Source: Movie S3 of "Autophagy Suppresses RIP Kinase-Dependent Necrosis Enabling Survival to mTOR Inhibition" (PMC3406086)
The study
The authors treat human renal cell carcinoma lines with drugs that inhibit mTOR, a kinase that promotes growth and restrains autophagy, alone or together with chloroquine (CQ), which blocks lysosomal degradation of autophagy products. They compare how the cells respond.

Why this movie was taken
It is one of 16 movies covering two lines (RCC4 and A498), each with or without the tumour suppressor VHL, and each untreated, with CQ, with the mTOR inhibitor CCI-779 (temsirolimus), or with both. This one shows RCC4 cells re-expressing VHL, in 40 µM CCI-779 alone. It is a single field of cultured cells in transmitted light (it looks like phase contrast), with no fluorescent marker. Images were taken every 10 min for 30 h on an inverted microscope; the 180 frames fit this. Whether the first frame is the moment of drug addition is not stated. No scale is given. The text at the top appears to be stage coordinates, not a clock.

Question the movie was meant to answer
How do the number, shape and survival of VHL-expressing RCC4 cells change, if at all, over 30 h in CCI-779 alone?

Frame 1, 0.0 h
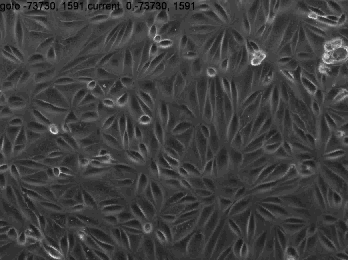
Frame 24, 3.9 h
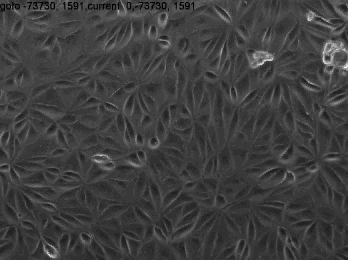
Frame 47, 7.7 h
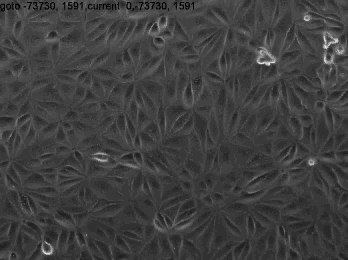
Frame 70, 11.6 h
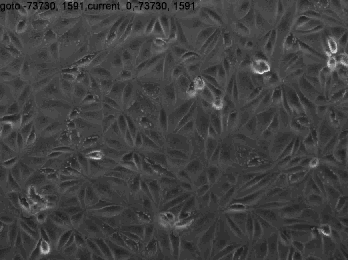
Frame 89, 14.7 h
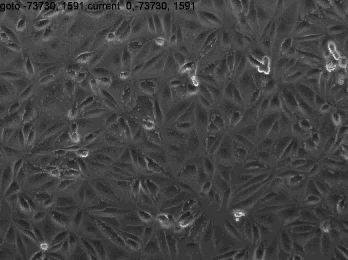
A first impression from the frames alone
Radial asters in a spindle-cell layer, partly replaced by an aligned stream. In the first third of the movie many cells point their tips at shared foci, forming near-complete radial asters. By about 24-30 h the region left of and below centre is a long curved parallel stream, although a new aster forms near the right around 28.0-28.5 h. Crowded spindle-shaped cells in culture usually behave like a nematic and show mainly half-integer (+1/2, -1/2) orientation defects. Full asters (+1) need an added cause, such as a contractile focus, polar order or an adhesive centre. The background and drug question do not explain the asters. That they are contractile foci is inference; my notes treated them only as shared tension or crowding.

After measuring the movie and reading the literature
Kidney cancer cells point at shared hubs
In this crowded layer of kidney cancer cells, groups of spindle-shaped cells point inward at shared hubs more often than chance allows for most of a day; untreated cells of the same line start with hubs too, so the drug need not cause them, and most hubs are incomplete fans.

The first reader saw spindle cells fanning round shared hubs, later partly replaced by a parallel stream. What hubs are made of, and whether they pull, cannot be tested here: there is no stain, ablation or inhibitor, and only one field per condition.

The fans are real. They are obvious in frame 1 and visible through the first 18 h. A radial-order detector, checked on synthetic asters, vortices and random fields, finds about ten radial and two or three tangential centres per frame in the first 6 h. A random field with the same power spectrum gives about four radial centres at frame 1, and 0 of 40 surrogates reach the observed nine.

"Full aster" is too strong for most of them. Of 121 early detections, 26% wind by +1 and 67% by +1/2, though noisy synthetic asters are undercounted too. A strict test leaves 1.75 radial +1 hubs per frame and no vortices in 12 early frames, against 0.10 and 0.18 expected. So a couple of true asters sit among many incomplete fans, with about 27-44 half-integer defects of each sign.

The stream is weak. Order left of centre is 0.37 at frame 1, dips, and reaches 0.40-0.50 only in the last frames; whole-field order stays at or below about 0.1. The late aster does form, beside a rounded cell.

The drug need not cause the hubs: untreated RCC4+VHL cells have them at frame 1. Hubs decline in all three RCC4+VHL movies. A radial excess is weaker in the others: S7 without VHL starts with one, S5 does not, and A498+VHL shows none in the frames read. This argues against a simple VHL effect. Slower loss in CCI-779 is possible but contradicted by S7, which loses its excess by 10 h.

Contractile foci gain no support from motion: hubs show no inflow, where a strong synthetic contraction is detected. Weak or static tension remains possible. Rounded cells are scarcely closer to hubs than random points.

My best reading is that tapered cells share tip contacts and pack radially near confluence. The packing and its decline are measured; the cause is inferred.

The source paper uses these movies for cell death, and Figure S1B neither names nor measures the pattern. Radial alignment is known in confined fibroblasts and myoblasts, and spontaneous +1 spirals in stromal layers. What is left is a small new example in an unconfined carcinoma layer, worth staining and replicating.

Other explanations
1. Actively contractile foci (first reader's inference), about 15%. For: radial cells; contractility and adhesion are needed for radial alignment in confined fibroblasts. Against: no inflow at long-lived hubs, +0.016±0.008 px per 30 min (n=409 repeated samples, slightly outward if anything) against random -0.003±0.010. The positive control was one strong synthetic contraction (-0.58 px), so weak contraction and balanced static tension are not excluded.
2. Ordinary half-integer nematic, with asters over-read by eye, about 15%. For: two thirds of hubs wind by +1/2, and about 27-44 half-integer defects of each sign are present. Against: strict +1 hubs are about 17 times the null early, with no strict vortices in 12 sampled frames.
3. Hubs set by rounded or dead cells on top, about 5%. For: a bright cell sits at the right hub around frames 36-80 and one at the late aster. Against: that hub has no bright cell centred on it at frame 1, and bright bodies lie within 12 px of a hub in 13% against 10% of random points; median distance is 26 against 30 px, slightly nearer.
4. CCI-779 induces the hubs, under 5%. Against: untreated S1 has them at its first frame.
5. CCI-779 delays their loss, about 20%, compatible with the main reading. For: untreated reaches null by frames 30-60, this movie by about 130-165. Against: CQ alone holds to about frame 100, S7 in CCI-779 loses its excess by frame 60, and there is one field per condition.

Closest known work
All opened papers were read by keyword passages.
Nearest: PMC8478414 (opened): rat embryonic fibroblasts align radially in confined circles, needing contractility and adhesion; it also says confined C2C12 spirals evolve to asters. Same: radial spindle cells. Differs: confined, only at the boundary.
PMC10977694 (opened): unconfined stromal layers with +1/2 comets and +1 spirals where cells pile up. Same: spontaneous integer defects without confinement. Differs: spirals, much larger scale, over days, dense centres.
PMC10372565 (opened): ridges impose +1 and -1 defects on fibroblasts.
PMC10019763 (opened): unconfined C2C12 with +1/2 defects; integer asters or spirals in small confined domains.
PMC7612693 (Guillamat 2022): tried, not in the open collection.
PMC11459176: abstract only. PMC9944072: abstract only, storiform tumour pattern, a resemblance.
Left as new: several radial hubs with few vortices in an unconfined carcinoma layer.

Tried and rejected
Inward flow at hubs: none found; control only for a strong contraction. Rounded cells marking hubs: 13% against 10% for random. Track lifetime as proof of stability: shuffled control nearly as high at 5 h. Rising density: dark-body count flat. Half-integer census: equal numbers of each sign, partly set by smoothing. Drug as cause: hubs present in untreated S1. VHL as strengthening the hubs (my first draft): dropped, because S7 without VHL starts with 7 against 1.9. At a looser threshold vortices match or exceed asters around 21-27 h (8.0 vs 9.3 and 6.3 vs 8.3 per frame), so there is no radial excess then. Whole-field order in the main movie does not rise.

